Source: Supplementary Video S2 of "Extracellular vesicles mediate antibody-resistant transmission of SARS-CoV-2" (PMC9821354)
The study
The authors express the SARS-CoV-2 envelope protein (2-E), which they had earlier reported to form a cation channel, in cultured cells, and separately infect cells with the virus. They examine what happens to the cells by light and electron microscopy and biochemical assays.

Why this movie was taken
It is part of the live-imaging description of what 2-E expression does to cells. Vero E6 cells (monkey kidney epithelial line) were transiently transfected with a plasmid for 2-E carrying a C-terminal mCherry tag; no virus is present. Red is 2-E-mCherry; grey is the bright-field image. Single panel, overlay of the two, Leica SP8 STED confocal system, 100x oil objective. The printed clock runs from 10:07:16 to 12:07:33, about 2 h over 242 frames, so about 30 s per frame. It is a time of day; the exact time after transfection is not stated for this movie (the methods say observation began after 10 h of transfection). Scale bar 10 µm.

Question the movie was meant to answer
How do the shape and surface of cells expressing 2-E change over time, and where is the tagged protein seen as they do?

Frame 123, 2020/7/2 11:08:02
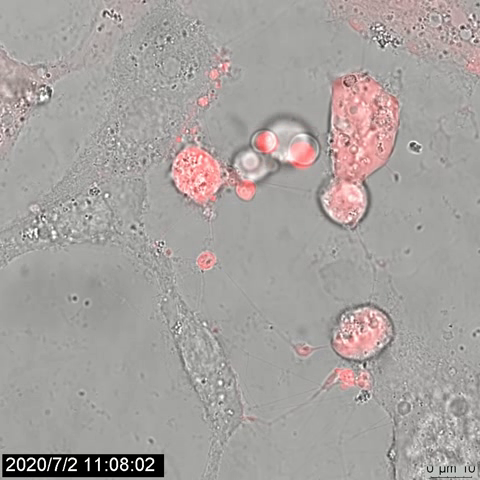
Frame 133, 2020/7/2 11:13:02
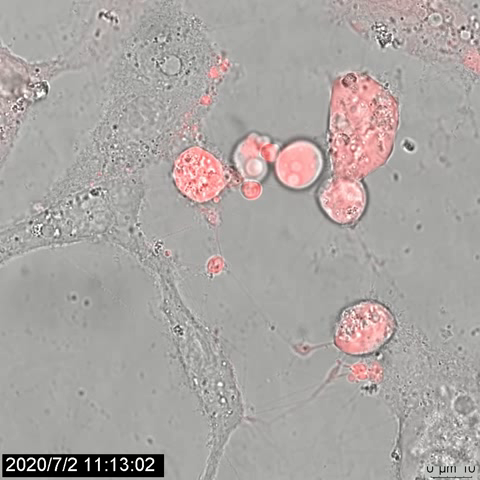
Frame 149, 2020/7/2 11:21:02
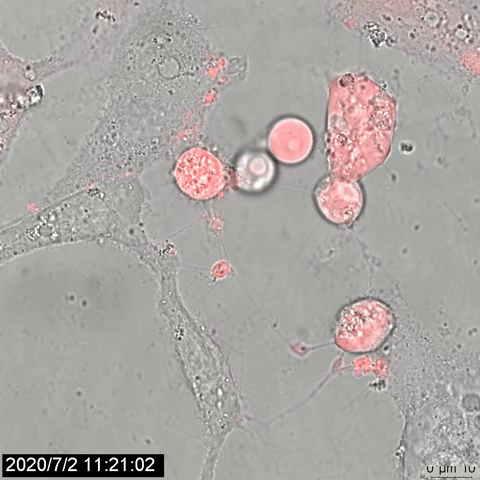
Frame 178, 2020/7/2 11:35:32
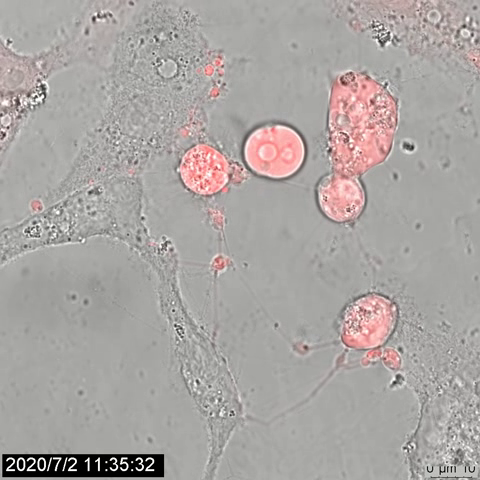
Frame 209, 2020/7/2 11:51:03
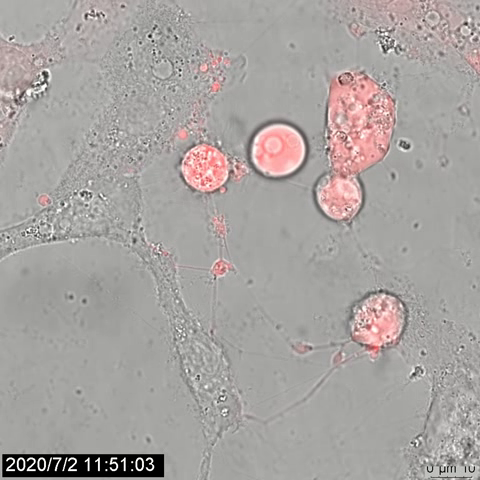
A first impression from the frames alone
Labelled spheres coalesce stepwise into one, with inner compartments preserved. Frames: the small spheres lose their outlines into the stalk body (about 133-138). The last two spheres, about 11 and 9 µm across, stay separate through 159, form one broad mass by 166, a single oval by 173 and a near-sphere of about 13 µm by the end. Clear compartments remain distinct inside. Established: dying-cell blebs usually swell, detach or burst, and merging of the plasma-membrane bodies themselves is less expected; reopening of a narrow neck gives the same picture without fusion. Inference: these bodies have fluid contents, a weak cortex and either fusion-competent membranes or hidden continuous necks. Either way, a cluster of bubbles is turning back into one large body.

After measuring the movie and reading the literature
Tethered bubbles from a dying cell rejoin
A cluster of large bubbles hanging from a dying cell pulls together into one round body within minutes, an event the source paper already shows as "fused EVs"; the bubbles may only be lobes of one body rejoining through open necks, but this movie cannot prove that.

The observation is real, in one cluster of one movie, and the source paper already shows it. Beside a round cell expressing the tagged envelope protein hangs a group of labelled spheres. Between frames 134 and 139 the small ones join the body on the stalk. Two spheres remain, 10.2-10.5 µm across and, out of focus, about 8.7 µm. The right sphere holds its place through frames 141-159, then moves 3.4 µm in one 30 s step and 2.35 µm in another at 163. One outline encloses both from 166, its aspect ratio falls from 1.35 to about 1.07 in roughly 6 min, and the final diameter is 12.1-12.8 µm against 12.2 µm predicted from the two parts. Clear compartments persist to the last frame. Stacking in depth therefore does not explain it.

Whether membranes fused is untested. No dye, z-stack or label-exchange test exists, and the red channel is clipped. A search for a neck gave a mixed answer: a thread links the bodies at 140-144, a nub remains at 148-150, and nothing is visible at 151-159.

I still favour one connected body, at about 0.65. At frame 4 it is a single 14.2 µm sphere, and before frame 134 it returns from elongated to round six times in the frames that could be measured, although turning could mimic some of these. One neighbouring body passes its contents through a visible neck (frames 24-33). Against this, the volume fell from 1499 to 928-1098 µm³ over the movie, the neighbour's summed lobe volume also fell, and one small sphere stayed apart for about 50 min. Focus or lost material may be to blame. Contraction, and any role of the envelope protein, are guesses.

One of two other movies opened shows a similar return: in Video S3 two lobes join and then merge with the cell. None was seen in the sampled frames of Video S1.

The paper lists "shedding, sliding and fusion". Supplementary Fig. S5b boxes this very cluster at six times as "fused EVs", and S5c shows the S3 case. Controls in Fig. S1 lack blebs; Fig. S8 does not test necks. The nearest other paper opened, PMC6391022, describes blebs filled by moving cytoplasm, without rejoining lobes.

What is left is a caution: the published "fusion" may be lobes of one body coming back together. Photobleaching one lobe before contact, with z-stacks and a membrane dye, would decide.

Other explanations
Rival 1: true fusion of sealed bodies, as the authors' label implies. For: sharply bounded spheres with no visible neck at 151-159, then a step within 30 s; the source names fusion. Against: no test of sealing; the body was one at frame 4 and threads linked the parts at 140-144. About 0.3. Resealing after a real scission at 145-151 falls here. Rival 2: overlap along the optical axis. For: the left body lies at another height until about 162. Against: one outline from 166, steady rounding, summed volume reached, compartments in one outline to 242. About 0.03. Rival 3: one sphere swells while the other bursts or leaves. Against: the left body's compartment and debris are carried into the joint body. About 0.02.

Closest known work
Nearest opened: PMC9821354, the source (text passages, Fig. 1 and supplement): same cells, same movie, same event, called EV fusion. Left as new: only measurements and the untested neck alternative. PMC6391022 (opened; only its abstract matched): zebrafish germ-cell blebs fill by cytoplasm moving within the cell at unchanged total volume; the same redistribution principle, but no tethered lobes rejoining and no dying cell; volume was not constant here. PMC4709586 (abstract only): encapsulated actomyosin repeatedly deforms a lipid interface; similar shape changes, reconstituted system. PMC4632591 (abstract only): model of bleb retraction by cortex reformation; not dying-cell bodies.

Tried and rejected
Red intensity as a test of lumen continuity: 36-51% of pixels clipped. Thresholding to track the round cell returned nothing, replaced by template matching. Left-body diameters at 150 and 157 (7.3 and 6.9 µm, quartiles 4.7-11.7) rejected as failed fits. Watershed lobe volumes of the second body are noisy and do not conserve volume. The darkness profile across the S3 gap was not decisive; S3 rests on images. Bright-field neck search at 151-159 found none. Shape-state count: only 71 of 160 frames measurable, and rotation cannot be told from reshaping. The change at 119-141 was left out because the mask merges neighbours.

